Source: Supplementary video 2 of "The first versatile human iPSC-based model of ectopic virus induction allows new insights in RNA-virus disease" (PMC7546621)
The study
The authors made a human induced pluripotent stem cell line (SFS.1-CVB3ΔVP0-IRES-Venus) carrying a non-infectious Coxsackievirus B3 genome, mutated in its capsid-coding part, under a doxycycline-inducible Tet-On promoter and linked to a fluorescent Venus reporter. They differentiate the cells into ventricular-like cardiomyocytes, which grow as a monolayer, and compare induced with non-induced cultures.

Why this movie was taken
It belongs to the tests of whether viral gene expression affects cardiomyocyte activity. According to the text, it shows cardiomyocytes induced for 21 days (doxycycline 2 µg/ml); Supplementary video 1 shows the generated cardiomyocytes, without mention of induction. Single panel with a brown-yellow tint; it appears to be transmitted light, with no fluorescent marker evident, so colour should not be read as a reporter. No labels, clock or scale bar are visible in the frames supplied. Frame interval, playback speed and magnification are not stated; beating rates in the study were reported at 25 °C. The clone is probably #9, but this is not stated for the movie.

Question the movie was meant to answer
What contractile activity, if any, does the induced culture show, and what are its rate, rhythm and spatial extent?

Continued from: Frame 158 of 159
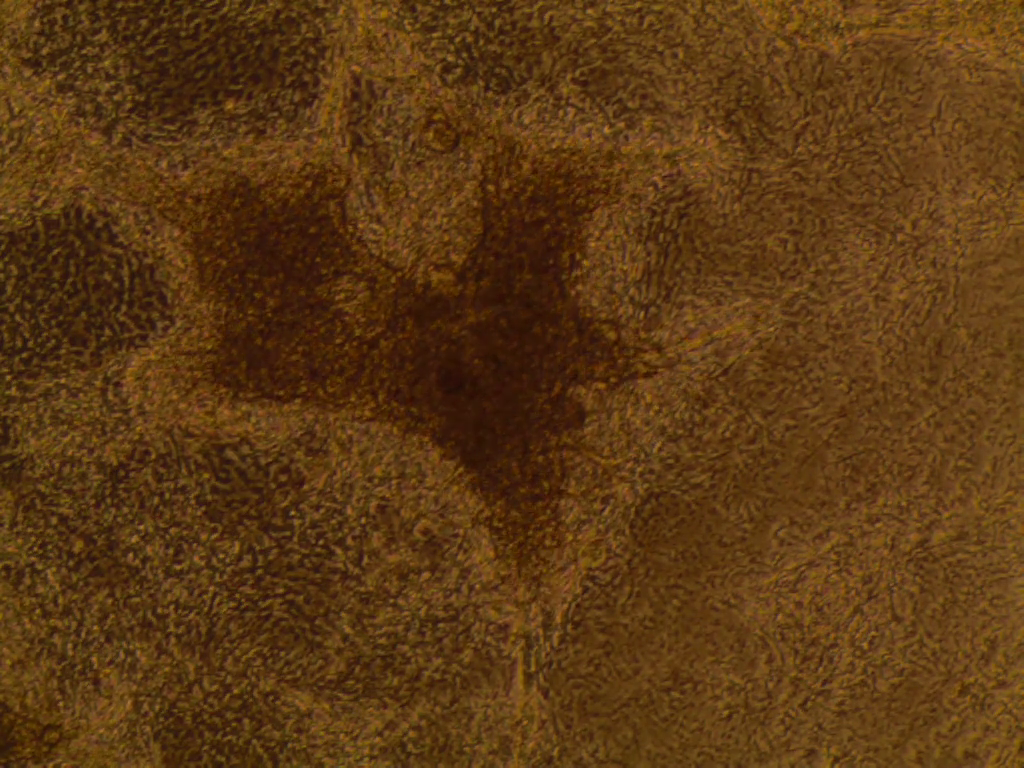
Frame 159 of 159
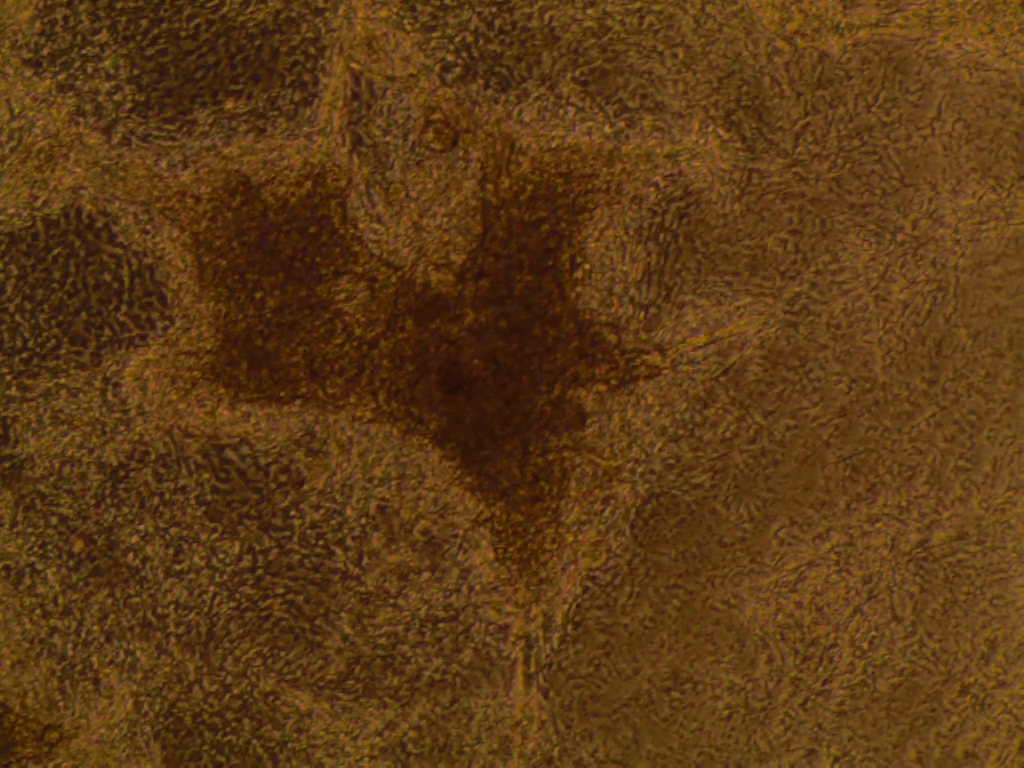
The mass relaxes in this last frame, completing most of the fourth beat. The upper and left arms, lower lobe and side arm move back outward and recover about 80-90% of their shortening, the anchoring strand is released, and the core spot returns with them. As calcium is pumped back and cross-bridges detach, the strands and matrix stretch the arms out again. At the far margin beyond the upper arm tissue is just beginning to move outward, at the same late stage as in the three earlier beats.

The induced culture thus makes four coordinated contractions, beginning in the mass at frames 13, 22, 102 and 155. Each involves the mass and tissue at the field margins, starts toward the lower-lobe side and ends at the opposite margin, which fits excitation spreading through coupled cells. The gaps of nine, eighty and fifty-three frames make the rhythm irregular. With an unknown frame interval no beats per minute can be given, and any viral effect needs comparison with matched non-induced cells.

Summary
Human iPSC-derived, ventricular-like cardiomyocytes, probably with stromal cells or matrix among them, form a thin sheet around a thick, branched mass tethered by strands. In cardiomyocytes generally, depolarisation triggers calcium release, myosin shortens the sarcomeres and gap junctions spread the excitation; calcium reuptake then lets the tissue relax.

Here the mass contracts four times, beginning at frames 13, 22, 102 and 155. Each time its arms and strand are drawn toward the core within one or two frames and then recoil to the same resting shape. The opposite ends of the mass approach by only about 0.7-1.1% of their separation; the fourth beat is the strongest. In the first three beats the lower lobe and the marginal tissue on its side stir one or two frames ahead. In all four, the upper arm and the tissue beyond the left arm peak later, and the far margin beyond the upper arm moves last, when the mass has nearly relaxed. Between beats, at about frames 33-100 and 111-154, nothing moves. The thin sheet stays still throughout, and the layer remains continuous. No viral protein is visible here.

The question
The movie answers most of it. After 21 days of doxycycline the culture still beats: four contractions, each with shortening and recoil. They involve the mass and three places at the field margin, in a repeated order that fits a wave of excitation through coupled cells. The wide thin sheet shows no movement.

The rhythm is irregular in frames, with gaps of 9, 80 and 53. The rate in beats per minute cannot be given, because the frame interval is unknown and the picture advances in uneven steps, so the gaps may not be exact. In Supplementary video 1, whose text does not mention induction, most of the field moves about 21 times in 222 frames, regularly, every 10.6 frames. It shows another field and the two frame rates may differ, so it is not a matched control. Sparse beating here therefore cannot yet be ascribed to viral expression.

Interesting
1. Contraction crosses the field in the same order each time, and the last margin contracts when the mass is already long again. Excitation probably enters from the lower-lobe side and is conducted; dragging alone would peak with the mass. Confidence is fairly high for the order, moderate for conduction. Voltage imaging with a gap-junction blocker would test it.

2. The timing of activation varies far more than the response. The first two beats are nine frames apart, close to the 10.6-frame period of Supplementary video 1 if both files share a frame rate, and then come long pauses. An unstable pacemaker, blocked impulses or a triggered extra beat could explain this, as could viral damage or cooling: in other work iPSC-derived cardiomyocytes stopped beating near 20 °C (PMC10098744). Confidence in any one cause is low. Longer recordings at 25 and 37 °C, in induced, non-induced and doxycycline-treated parental cultures, with voltage dyes upstream of this field, would separate them.

3. The mass and some margins move while the sheet between them does not. The sheet may be held by the stiff dish, poorly coupled or non-myocyte. In other work stiff substrates distort contraction of such monolayers even where action potentials are identical (PMC9299844), so stillness does not prove electrical silence. Confidence is low. Calcium imaging across the boundary, with troponin T, connexin 43 and vimentin staining, would test this.

